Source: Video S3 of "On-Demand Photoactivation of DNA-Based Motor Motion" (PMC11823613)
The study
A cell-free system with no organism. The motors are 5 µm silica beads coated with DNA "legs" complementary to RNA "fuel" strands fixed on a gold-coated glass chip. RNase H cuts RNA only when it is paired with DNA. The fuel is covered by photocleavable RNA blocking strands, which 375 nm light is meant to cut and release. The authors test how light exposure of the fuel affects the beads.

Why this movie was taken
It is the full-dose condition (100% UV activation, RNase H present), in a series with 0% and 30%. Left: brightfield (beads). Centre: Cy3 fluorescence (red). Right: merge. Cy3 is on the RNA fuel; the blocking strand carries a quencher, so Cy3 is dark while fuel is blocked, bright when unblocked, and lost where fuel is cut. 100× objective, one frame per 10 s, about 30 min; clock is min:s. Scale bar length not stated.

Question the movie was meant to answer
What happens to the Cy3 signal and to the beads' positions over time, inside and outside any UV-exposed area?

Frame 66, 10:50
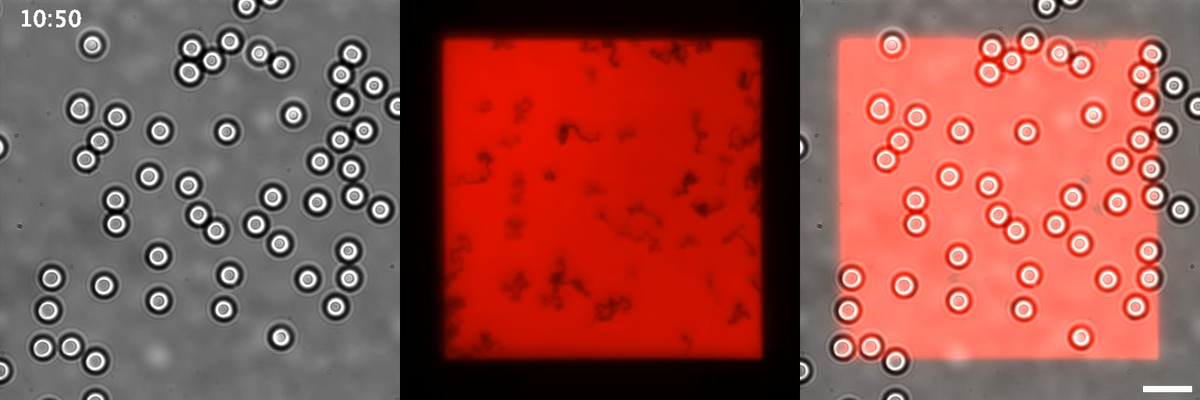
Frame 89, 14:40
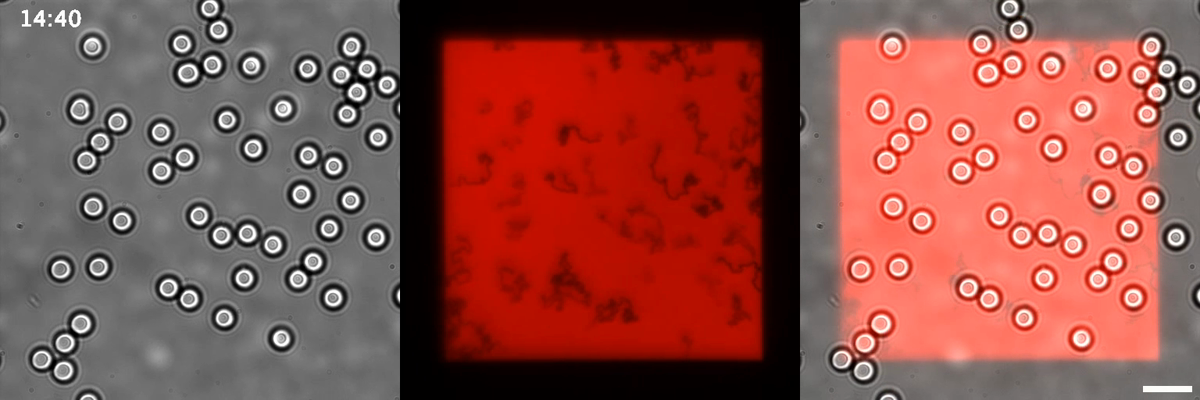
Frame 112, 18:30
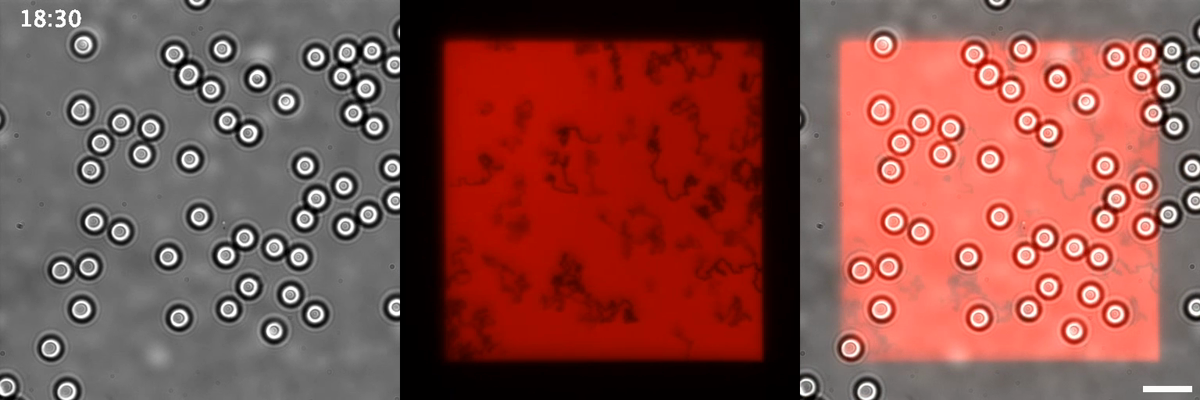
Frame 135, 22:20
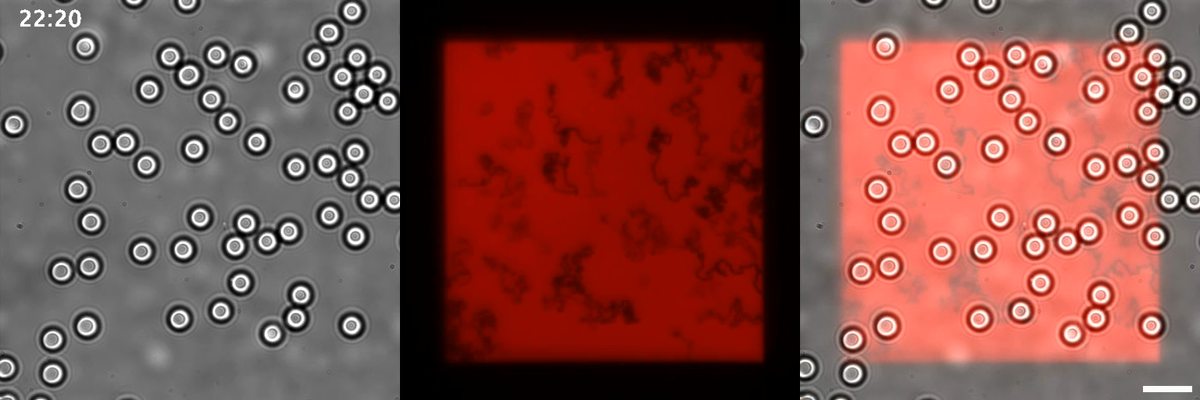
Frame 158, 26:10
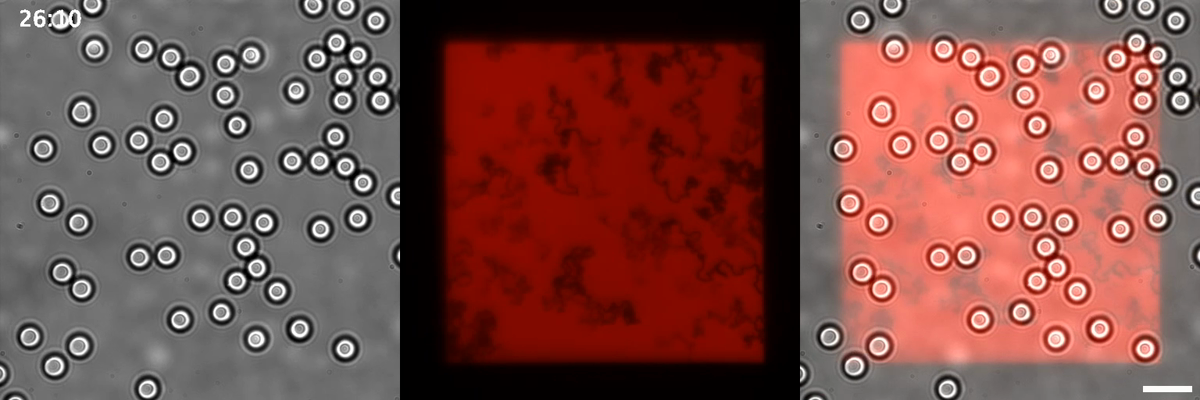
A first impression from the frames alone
Motors tend to run along the fuel boundary instead of heading into fresh fuel or leaving. Seen in frames: the bead entering near 10:30 follows the inner edge before turning inward, the one entering near 22:00 works along the inside of an edge, and a late bead runs beside the edge near a lower corner and leaves a dark band. Beads also line up along the upper edge (about 05:00-10:10) and right edge (from about 08:30), where heavy dark patches build up. Inference: at the border a motor has fuel on one side only. The blocked region outside and the strip it has just spent could together act as a rail, so a light-drawn edge may guide motors with no physical wall. Simple capture of diffusing beads at first contact could also cause the pile-up, but not the travel along the edge.

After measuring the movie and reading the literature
Beads gather at fuel edge, no rail seen
DNA-coated beads become denser at the rim of a light-exposed square, early on about as much as sticking on contact predicts; 2 of 18 beads crossing into the square ran clearly along the rim, no more than random walking beside a one-sided border gives.

These beads burn the RNA they walk on, so a border between open and blocked fuel might steer them: nothing to grip outside, nothing left behind. The first reader proposed that a light-drawn edge acts as a rail.

The tests came out against a rail. Of 18 inward crossings, 2 ran over 20 px (4 µm) along the edge within two minutes (tracks 55 and 62). As a group, newcomers' share of motion parallel to the edge is 0.72, 0.51 and 0.40 at 2, 4 and 6 minutes, inside the unguided range once their higher speed is matched. Long runs fill 3.9% of windows in the rim strip, from 5 of 18 beads; five equal strips inside the square give 2.2-5.4%. Alignment is clear only within 4 px of the edge (0.60 and 0.64 against 0.5), where walkers simply forbidden to step outside give 0.56-0.60 and 0.55-0.64. The method detects guidance: steering 40% of rim steps gives about 0.86 at 4 and 6 minutes. Weak steering, about 20% or less, is not firmly excluded.

The pile-up is real. The outer 12 px holds 4.3 beads at the start, 9.9 in frames 21-50 and 5.8-7.2 after frame 90, while deep-interior density stays flat. The rim ends about twice as depleted of Cy3 as the interior, and the same mask is nearly empty early, so uneven light is not the reason. The 30% movie shows a modest rise and the 0% movie none, with few beads near its virtual rim.

Sticking at contact accounts for the early pile-up: a corrected simulation gives 8.6 beads [6.1-11.5] against 9.9. Only 6 of 14 early rim beads arrived from outside; the rest were already there or inside. Later the model fails: it predicts 11.6 and 12.8 beads where 5.8 and 7.2 were seen, and allowing some escape does not close the gap. Real beads leave the rim faster than modelled, and 4 of 39 early insiders later left the square. This is opposite to retention by an edge; its cause is untested.

The source paper says diffusing motors randomly meet and bind exposed fuel and follow narrow lines, less so wide ones. Its figures of this experiment do not analyse the rim; Supplementary Figure 6 shows U-turn or escape at a fuel-density interface. The Lawnmower motor was guided by walled channels, a different geometry.

Conclusion: in this one field, crowding and depletion at the border are seen; the claimed tendency to run along it is not distinguishable from chance beside a one-sided border.

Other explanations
A. Strong edge guidance (border plus spent strip as a rail), about 3%. For: 2 of 18 entries ran over 20 px along the edge in 2 min. Against: positive control; walkers steered on 40% of rim steps give a parallel share of 0.86 [0.58-0.97] at 4 min and 0.86 [0.54-0.97] at 6 min; observed 0.51 and 0.40.

B. Weak or brief guidance at first entry, about 8%. For: 2-min share 0.72; along-edge distance exceeds the null before speed matching (p = 0.01-0.03). Against: p = 0.12-0.22 after matching, with two beads dominating; 20% steering predicts rim time of 0.80 [0.67-0.92], observed 0.64. That steering control was not speed-matched, so weak steering is not firmly excluded.

C. Fuel-seeking inward motion that empties the rim, about 10% as an added factor. For: late rim counts fall below every capture model. Against: not tested directly; crowding or faster newcomers could do the same.

D. Tilt or flow loads one edge. For: free beads drift left 0.6 px per frame, which could feed the right edge. Against as the whole account: the upper edge also fills, and the 0% movie shows no pile-up, though few beads were near that virtual rim and its flow differs.

E. Illumination artefact for the dark rim, under 2%. Against: absent at frames 8-12 with the same mask.

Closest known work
Nearest: PMC11823613 (source; opened in passages): same system; capture from diffusion, guidance on tracks near the pattern resolution, U-turn or escape at a fuel-density interface. It does not analyse the rim of a wide area. What is left as new is only a negative measurement: no detectable guidance by that rim in one field of view.
PMC10891099 (Lawnmower, protein burnt-bridge motor; opened in passages): guidance in 2.2 µm channels with physical walls, and larger steps at the border between visited and unvisited lawn. Here the border has no wall.
PMC10214370 (influenza motility on receptor gradients; search result only) and PMC9228586 (polyvalent burnt-bridge model; search result only): not opened.

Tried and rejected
Hand-made ring template failed; replaced by one measured from beads. The first capture simulation had a coding slip: the stop-at-contact line never ran, so beads stopped where their step landed. Rerun corrected, with lower reservoir density and with leaving allowed; early agreement and late misfit both stand. The first newcomer null was not speed-matched and gave nominal excesses (p = 0.01-0.03); matching a 1.20-fold higher step size gave p = 0.12-0.22. Edge alignment at 12-18 px over 3 min, 0.61 [0.44-0.71], includes 0.5. Headings within 30° at 4-8 px over 60 s, 0.45, are slightly above the simulated 0.40-0.41, without an interval. Unbound beads outside show 3-min alignment of 0.67-0.69; not motor walking. Limits: one field of view, 18 crossings, correlated windows, display-scaled fluorescence. Stripes, curves and channels, as the reader proposed, cannot be tested here.

